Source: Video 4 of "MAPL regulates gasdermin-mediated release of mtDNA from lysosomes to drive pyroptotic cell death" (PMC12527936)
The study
The authors force human cell lines to make MAPL, a SUMO ligase of the mitochondrial outer membrane, using an adenovirus. They study how the cells die, and what happens to mitochondrial DNA and lysosomes along the way.

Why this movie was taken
To follow DNA at a single lysosome in a live cell. The cells are U2OS (human osteosarcoma) stably expressing galectin-3 fused to RFP, and have expressed MAPL for 48 h. PicoGreen (green) stains DNA. Galectin-3-RFP (magenta) is a cytosolic protein that gathers on lysosomes whose membrane is damaged. MitoTracker (blue) labels mitochondria. Overlapping colours can look white. The view is a small crop from spinning-disk confocal imaging; the paper says it focuses on a larger galectin-3-positive lysosome. There is one panel. The printed clock runs from 00:00 to 00:40, read as minutes:seconds, with 28 frames about 1.5 s apart. No scale bar is given.

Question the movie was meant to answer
How do the DNA signal and the galectin-3-positive lysosome behave over time, in shape, position and brightness?

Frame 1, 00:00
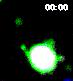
A lysosome normally keeps its acid and hydrolases behind a sealed membrane, where DNase II digests mitochondrial DNA delivered to it (PMC8149644); mitochondrial DNA otherwise stays packed in nucleoids inside mitochondria. Galectin-3 is diffuse in the cytosol until a lysosome is breached. It then binds the sugars exposed from the lumenal face (PMC12128658), so its accumulation reports damage. The experiment asks what DNA does at such a lysosome after 48 h of forced MAPL expression.

This lysosome is already damaged and loaded with DNA when filming starts: galectin-3 and PicoGreen coincide in one large, rounded body. Overlap of those two signals is enough to explain its saturated core, so nothing here shows MitoTracker or engulfed mitochondrial material inside; saturation would also hide it, along with the internal arrangement. PicoGreen signal extends beyond the galectin-3 core as a rim, which blur of a bright source could partly produce. Blur does not easily explain the projections: a narrow one ending in a bead, a broader bulge, and a short one whose tip also appears to carry galectin-3. These may be DNA emerging through the membrane, DNA-containing tubules, or small DNA-bearing bodies docked outside. Two fainter PicoGreen spots lie apart, and one MitoTracker-positive mitochondrion lies nearby. PicoGreen cannot tell mitochondrial from nuclear DNA, and one frame cannot show direction of movement.

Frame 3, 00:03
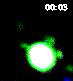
The projections stay attached to the damaged lysosome for three seconds while changing shape, so they behave as flexible, mobile structures rather than fixed outgrowths. The whole body shifts slightly toward the beaded projection. The neighbouring mitochondrion, cut off by the edge of the view, seems to shift a little the same way, so some of this could be drift; the PicoGreen spot near it moves in a different direction, so drift is not the only motion, and cytoskeletal tugging or passive jostling could contribute. The bead barely advances as the body closes in, and its narrow neck becomes short and its PicoGreen signal fainter and less distinct. That could mean retraction, tilting out of the focal plane or DNA redistributing; the frames cannot separate these.

The broader bulge becomes dimmer and more lobed, while the short projection on the opposite flank thickens into a rounded knob, with its galectin-3-like tip less distinct. No DNA visibly detaches, so release is not shown yet. Of the separate PicoGreen spots, one shifts and fades while the other brightens, probably small bodies moving through focus. The saturated core could hide any change in galectin-3 or DNA content.

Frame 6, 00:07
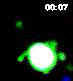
The DNA-bearing projection whips around its attachment on the damaged lysosome. By 00:04 its PicoGreen bead extends outward on a thin neck until only a narrow, dim gap separates it from the separate PicoGreen spot, so brief contact cannot be excluded; by 00:06 the two have parted. The bead then swings away and by 00:07 has reversed through a wide angle, pointing away from the flank. Its similar form suggests one structure, though the last swing is fast enough that replacement cannot be excluded. The bead's return to brightness makes retraction or DNA loss a less likely reason for the earlier dimming than tilt or movement through focus. The reversal fits a flexible tether jostled by the cytoplasm better than steady motor pulling in one direction. It could be a DNA strand with a compact end or a thin membrane tubule; galectin-3 is not evident along it.

The opposite knob, still with possible galectin-3 at its tip, now sits on a narrower, dimmer neck, and a small PicoGreen nub appears on the lysosome's underside. The broad bulge lies closer to the body. No piece is clearly released.

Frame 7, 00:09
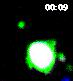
The DNA-bearing tether probably keeps swinging the same way and folds down against the damaged lysosome. The free beaded arm is gone at 00:09, while the PicoGreen rim on that flank has thickened and ends in a small point lower down, about where a collapsed arm would lie. This fits a flexible strand or tubule that stays attached. Retraction into the body or a tilt out of focus remains possible. The arm's loss does not show release: the separate PicoGreen spot above was already present, and its sharper, brighter signal more likely reflects movement into focus than newly freed DNA.

The lysosome itself looks less round, tapering toward the underside, where the nub has broadened into a blunt corner, so the body or its DNA coat is probably deformable. On the opposite knob, the pale tip now sits more clearly beyond the PicoGreen signal, suggesting that DNA and galectin-3-like material, perhaps with MitoTracker, occupy partly different parts of it. The neck remains thin and dim.

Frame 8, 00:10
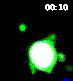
The folded DNA arm has probably stayed attached. Where it seemed to lie against the damaged lysosome, a short PicoGreen-positive stub now points down and away from the lower flank, while the rim above it has thinned. This favours an arm that folded and is now partly peeling away over retraction into the body, although its earlier bead is not distinct.

On the opposite upper flank, the broad bulge stretches into a tapered projection with a faint, bead-like end, so more than one site on this lysosome carries extensible DNA-containing material. Its dim PicoGreen signal could mean little DNA or a position partly out of focus.

The lysosome also shifts slightly toward the pale-tipped knob, which barely moves, so their gap narrows. The mitochondrion, although cut off by the edge of the view, does not move that way, so stage drift is an unlikely cause. The separate PicoGreen spot moves toward the lysosome, farther than the lysosome itself shifts, so it is probably an independent body. No DNA visibly detaches.

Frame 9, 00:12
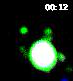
A second DNA-bearing arm now extends from the damaged lysosome. The tapered projection on its upper flank lengthens in under two seconds into a PicoGreen-positive bead on a thinner, dim neck, and it swings toward the separate PicoGreen spot. This resembles the first beaded arm, so a compact DNA mass on a flexible strand or membrane tubule may be a repeated arrangement here. Its growth could be new material paying out, or an existing arm unfolding or tilting into view. Galectin-3 is not clearly resolved along it.

The first arm has probably swung outward again: the lower stub is gone, and a faint PicoGreen patch, joined by a barely visible link, lies beside that flank. A dim body drifting into focus would look similar.

The lysosome moves slightly closer to the pale-tipped knob, which holds its place, and its underside looks rounder. The separate spot keeps approaching independently. Neither arm is clearly released.

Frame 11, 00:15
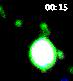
The second DNA-bearing arm stays attached and lengthens slightly over the next three seconds, so it is a persistent structure rather than a passing body in focus. Its PicoGreen bead moves outward and bends over on a dim neck, while the damaged lysosome, including its saturated core, tapers toward the arm's base. The body may be drawn into the arm by pulling, or a membrane tubule or DNA mass may be pushing outward; turning of an already uneven body could look similar.

The first arm's faint patch is lost beside the opposite flank, while other faint PicoGreen-positive bodies appear farther out. One could be a detached piece, but their fast movement and changing focus break the track, so release remains unproven. The separate spot, if it is the same one, now moves away, which suggests wandering rather than directed approach.

The underside gains a small tip whose mixed signal hints at galectin-3 beside DNA. The opposite knob remains attached.

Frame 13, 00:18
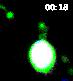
The damaged lysosome may now be shedding a DNA-bearing piece. Its side knob, still joined at 00:16, appears by 00:18 as a separate body across a clear gap, farther out than the lysosome's small shift explains. This is the best candidate yet for detachment, but the knob also becomes much dimmer, so a neck tilted out of focus, or a different body drifting in, remains possible. Its galectin-3-like signal falls by about half together with its PicoGreen, so defocus explains the dimming more simply than DNA alone staying behind or dispersing.

The second arm stays anchored. Its bead barely moves as the lysosome shifts away, and its neck lengthens and thins between the bead and a dim swelling at the base, as a stretched strand or tubule would. The lysosome narrows and its underside tip merges into a broader PicoGreen rim.

The separate DNA spot keeps receding and now seems joined by a thin strand to another PicoGreen-positive structure, so my earlier description of it as wandering may be wrong; it may be tethered elsewhere.

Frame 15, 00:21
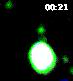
The second DNA-bearing arm behaves like a slack-and-stretch tether that is still anchored to the damaged lysosome. Its PicoGreen bead holds its place until 00:19 while the body edges away, then follows it by 00:21, and the dim neck shortens. Elastic recoil of a membrane tubule or a coiled DNA strand would do this; tilting or partial retraction could look similar. The lysosome's own shift is small, and the mitochondrion is now too cut off by the edge of the view to tell how much of it is drift, but the bead moves at least twice as far as the lysosome.

The side knob stays apart across a dark gap for three seconds, fading and then partly regaining both its PicoGreen and its galectin-3-like signal. That favours separation a little and argues that it has not simply lost its DNA, though joint fading of both signals also fits movement through focus, so a neck out of focus still cannot be excluded. A faint pale fringe remains on the facing flank.

The distant DNA spot jumps away by 00:19, then pauses and dims; its possible strand is no longer visible, so tethering there stays unproven.

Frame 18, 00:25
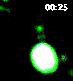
The second DNA-bearing arm extends again and takes on a beads-on-a-string form. Its end bead stays near its place, then edges outward as the damaged lysosome shifts slightly the other way. The PicoGreen swelling that sat against the body until 00:24 stands off by 00:25 as a second, dimmer bead, with only faint signal at the base. Compact DNA clumps along a strand could look like this, as could a membrane tubule pearling under tension, which in other systems can precede scission. The faint link may simply be thin or out of focus, so pinching off is not shown.

The side knob and lysosome move toward each other, narrowing their gap, with only faint pale specks between them. This weakens my earlier leaning toward separation: the knob could be tethered by an unseen neck, or free and jostling nearby. Its PicoGreen signal flickers without steady loss.

The lysosome, now oval rather than round, turns slightly but keeps its narrowed outline and DNA rim, so there is no sign of wholesale rupture.

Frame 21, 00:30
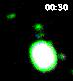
The damaged lysosome has probably kept its side knob all along, so my earlier leaning toward detachment now looks wrong. PicoGreen signal fills much of the gap by 00:28, and at 00:30 DNA again lies nearest the lysosome with the pale, possibly galectin-3-bearing tip outside it, the arrangement seen before the gap opened. A flexible neck returning to focus explains this most simply, though a free knob drifting back into contact would look similar.

The second arm also seems to remain tethered: its end bead shifts outward as the lysosome advances the same way, keeping their spacing. Its inner bead dims and resolves into a PicoGreen spot beside MitoTracker-like signal, repeated from 00:27 to 00:30. Mitochondrial material may accompany this DNA, or a mitochondrial fragment may sit alongside; movement between channel exposures could also separate the signals.

A small PicoGreen bulge on the upper shoulder may be another projection starting. The broad DNA rim persists, without visible bulk release.

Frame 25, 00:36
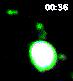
The second DNA-bearing arm stays with the damaged lysosome, and its base now looks connected again. Its end bead sways sideways until 00:34 and swings back by 00:36, keeping its distance from a nearly stationary body. The inner PicoGreen bead changes shape, splits briefly into two spots, then spreads into a dim patch reaching almost to the lysosome. This favours flexible DNA or a tubule over beads pinching off.

MitoTracker-like signal, clear at 00:33 and faint in the other frames, keeps to the same side of this DNA despite the changing motion, so exposure delay alone explains it less well. The brighter end bead shows no comparable signal, which argues against simple bleed-through from PicoGreen, so a mitochondrial fragment may accompany the arm.

The side knob holds its order, DNA inside and pale tip outside, supporting attachment. The shoulder bulge I suggested might be a new projection is gone by 00:31, so it was transient. The distant DNA body turns and resolves into two lobes with a pale end, probably a separate small organelle or fragment. No release is visible.

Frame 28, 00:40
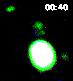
The damaged lysosome ends the movie still rich in DNA, though saturation prevents any estimate of how much it has kept, while its side structures lose and regain visible contact. The base of the second arm, which looked connected at 00:36, has a gap again from 00:37, so that link was brief or barely in focus. Its two PicoGreen beads crowd together by 00:37, remain nearly merged at 00:39, then separate at 00:40 with the end bead broader. Both keep station near the body, as slack beads on a strand or tubule would, although a free cluster docked nearby would look similar. MitoTracker-like signal beside the inner bead is barely above background at 00:37 and 00:39, then returns on the same side at 00:40, so the suggested mitochondrial material is not continuously visible.

The side knob loses its inner DNA signal, and a dark gap reopens as it shifts outward. It is a pale patch at 00:39; at 00:40 its galectin-3-like signal dims while weak PicoGreen persists. A similar gap closed earlier, so defocus or a stretched neck remains as plausible as detachment.

The body's underside briefly points, then rounds. Its saturated core and PicoGreen rim persist: over 40 seconds the movie shows mobile DNA around a galectin-3-positive lysosome, but no unambiguous release.

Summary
Lysosomes normally enclose and digest DNA; membrane damage exposes lumenal sugars that cytosolic galectin-3 binds. After 48 h of forced MAPL expression, this lysosome is already galectin-3-positive and PicoGreen-rich at 00:00, so the movie shows the aftermath of damage rather than its onset.

DNA-bearing projections move around a largely intact body. One beaded arm comes close to a separate DNA spot at 00:04, reverses by 00:07, folds against the flank by 00:09 and is later lost from view. A second arm extends at 00:10–00:15 while the lysosome tapers toward its base, then becomes two PicoGreen beads by 00:25. Their link to the body reappears at 00:36 and is lost again from 00:37. A side knob separates visibly at 00:18, seems rejoined from 00:27, then is apart and dim at 00:40. Such flexible motion fits DNA strands or membrane tubules jostled by the cytoplasm. The lysosome wanders within about a quarter of its own width, narrows to an oval at about 00:18 and stays that way; its saturated core and DNA rim persist, with no visible collapse.

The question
The movie answers the question partly. Shape and position are fairly clear: the lysosome stays near its place and goes from rounded to oval, while its DNA-bearing projections swing, stretch and become beaded (00:00, 00:07, 00:15, 00:25). Three projections touch the body at 00:00, but none is visibly continuous with it at 00:40, which is compatible with DNA leaving. Because earlier gaps closed, defocus or thin tethers remain possible, and release is not proven.

Brightness is poorly answered. Small structures flicker, probably partly through focus, while saturation hides changes in core DNA or galectin-3. The body's PicoGreen outline ends about 7% smaller in area and its galectin-3 outline about 4% smaller, which turning, focus or bleaching could explain as well as DNA loss. PicoGreen cannot identify the DNA as mitochondrial.

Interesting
1. The second arm forms separate DNA beads (00:25, 00:40). This could be compact DNA, perhaps nucleoids, on a strand, or a pearling membrane tubule; in other work damaged lysosomes generate tubules that are sorted into vesicles (PMC12459091). I am confident of the beads, not of their nature. Fast volumetric imaging with a lysosomal membrane marker, mtDNA labelling and TFAM, followed by correlative electron microscopy, would distinguish these.

2. MitoTracker-like signal lies beside the inner bead, clearest at 00:27, 00:30, 00:33 and 00:40 and near background at 00:37–00:39. It could be mitochondrial material travelling with the DNA, or a small mitochondrial fragment with nucleoids docked at the lysosome. The brighter end bead lacks it, which argues against PicoGreen bleed-through, but exposure delay keeps my confidence low to moderate. Single-dye controls, simultaneous acquisition and outer-membrane and matrix markers would test it.

3. The side knob often carries DNA nearest the lysosome and a pale, possibly galectin-3-positive tip outside (00:09, 00:30). It could be a damaged membrane bud or a small docked lysosome. The order is moderately convincing; its identity is uncertain. Unsaturated super-resolution imaging of galectin-3, LAMP1 and ESCRT proteins, with photobleaching to test continuity, would help.

